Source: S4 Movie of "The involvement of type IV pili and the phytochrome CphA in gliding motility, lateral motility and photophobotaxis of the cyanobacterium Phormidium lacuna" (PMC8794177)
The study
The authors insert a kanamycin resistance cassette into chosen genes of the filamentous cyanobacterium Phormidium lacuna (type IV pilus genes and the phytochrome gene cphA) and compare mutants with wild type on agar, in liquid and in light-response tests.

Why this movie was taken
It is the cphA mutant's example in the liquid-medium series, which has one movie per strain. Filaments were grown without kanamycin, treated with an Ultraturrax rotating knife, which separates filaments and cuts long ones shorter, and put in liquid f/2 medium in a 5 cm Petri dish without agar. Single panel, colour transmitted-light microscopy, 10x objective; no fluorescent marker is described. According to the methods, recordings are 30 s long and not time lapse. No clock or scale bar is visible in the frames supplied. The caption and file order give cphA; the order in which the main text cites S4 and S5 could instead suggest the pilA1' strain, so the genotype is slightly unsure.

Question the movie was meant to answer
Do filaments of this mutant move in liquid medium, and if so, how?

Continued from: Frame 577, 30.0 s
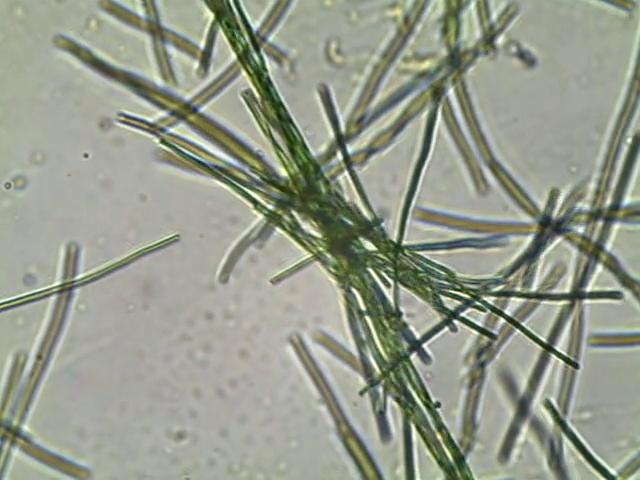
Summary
*Phormidium lacuna* filaments are stiff chains of cells that touch and probably grip one another, forming a jointed bundle. Swinging dominates: one trailing tip moved about six filament widths within 10.5–12.0 s while the core moved little more than one. A filament snapped straight at 0.6–0.9 s, two sprang apart at 9.9–10.3 s, and others slid lengthwise (6.6–8.9 s), crossed (18.3–19.8 s) or swung together abruptly near 22.5 s. The bundle drifted until about 23 s, slowed, slipped back after 26.1 s and nearly stopped by 28.8 s, while filaments kept pivoting to 30 s.

Two kinds of movement need separating. A suspended particle and the sharp lone filament each covered about 60% of the core's net distance, in a broadly similar direction, and slowed and reversed when it did. Flow therefore probably drove much of the drift. Some blurred filaments stayed put or moved the other way, so flow may differ with depth. Opposed swings and sliding within the bundle, continuing when drift stopped, still suggest local forces. Pili pulling at shifting contacts is my preferred guess, with elastic recoil, shear and passive levering contributing.

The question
Partly answered. Filaments of this strain move in liquid, chiefly by swinging sideways about contacts, sliding and changing partners within a bundle. The best evidence is movement relative to neighbours: lengthwise slipping by 8.9 s, crossing by 19.8 s, and opposed swings at 28.8–30.0 s while the core hardly travelled. Net bundle travel is weak evidence.

Companion recordings help. Wild-type filaments also rearrange locally around a clump that hardly drifts, as do those labelled pilA1' and pilB, whereas pilQ and pilT filaments look almost unchanged after 5 s. That supports a need for pili, though there is one recording per strain, with different clumping and flow. This movie does not show pili, prove active pulling, or follow bundle formation. Movement does not settle the genotype, since the pilA1' recording moves too. If the strain is cphA, this movement does not require the phytochrome; light responses were not tested here.

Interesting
1. Two trailing filaments reversed together near 22.5 s. They may share a contact that released strain or began pulling, or flow at their depth may have changed. Confidence is high in the timing, low in the cause. Faster imaging through depth, with labelled pili and a strain lacking pilus retraction, could separate these.

2. The upper and lower cords look more compact at 30.0 s than at 0.0 s, although some filaments splayed between. Repeated sliding and lateral adhesion might align filaments into cords. Confidence is low to moderate, because tilt or focus could mimic it. Longer recordings measuring filament angles in three dimensions, with beads reporting flow, would test it.

3. The curved filament beyond the core keeps a similar bend while swinging (16.8 and 23.0 s). It could have lasting curvature or a weak site, perhaps from cutting, rather than bending only under load. Confidence is moderate in the shape, low in the cause. Isolating bent filaments, staining for damaged cells and comparing uncut cultures would help.

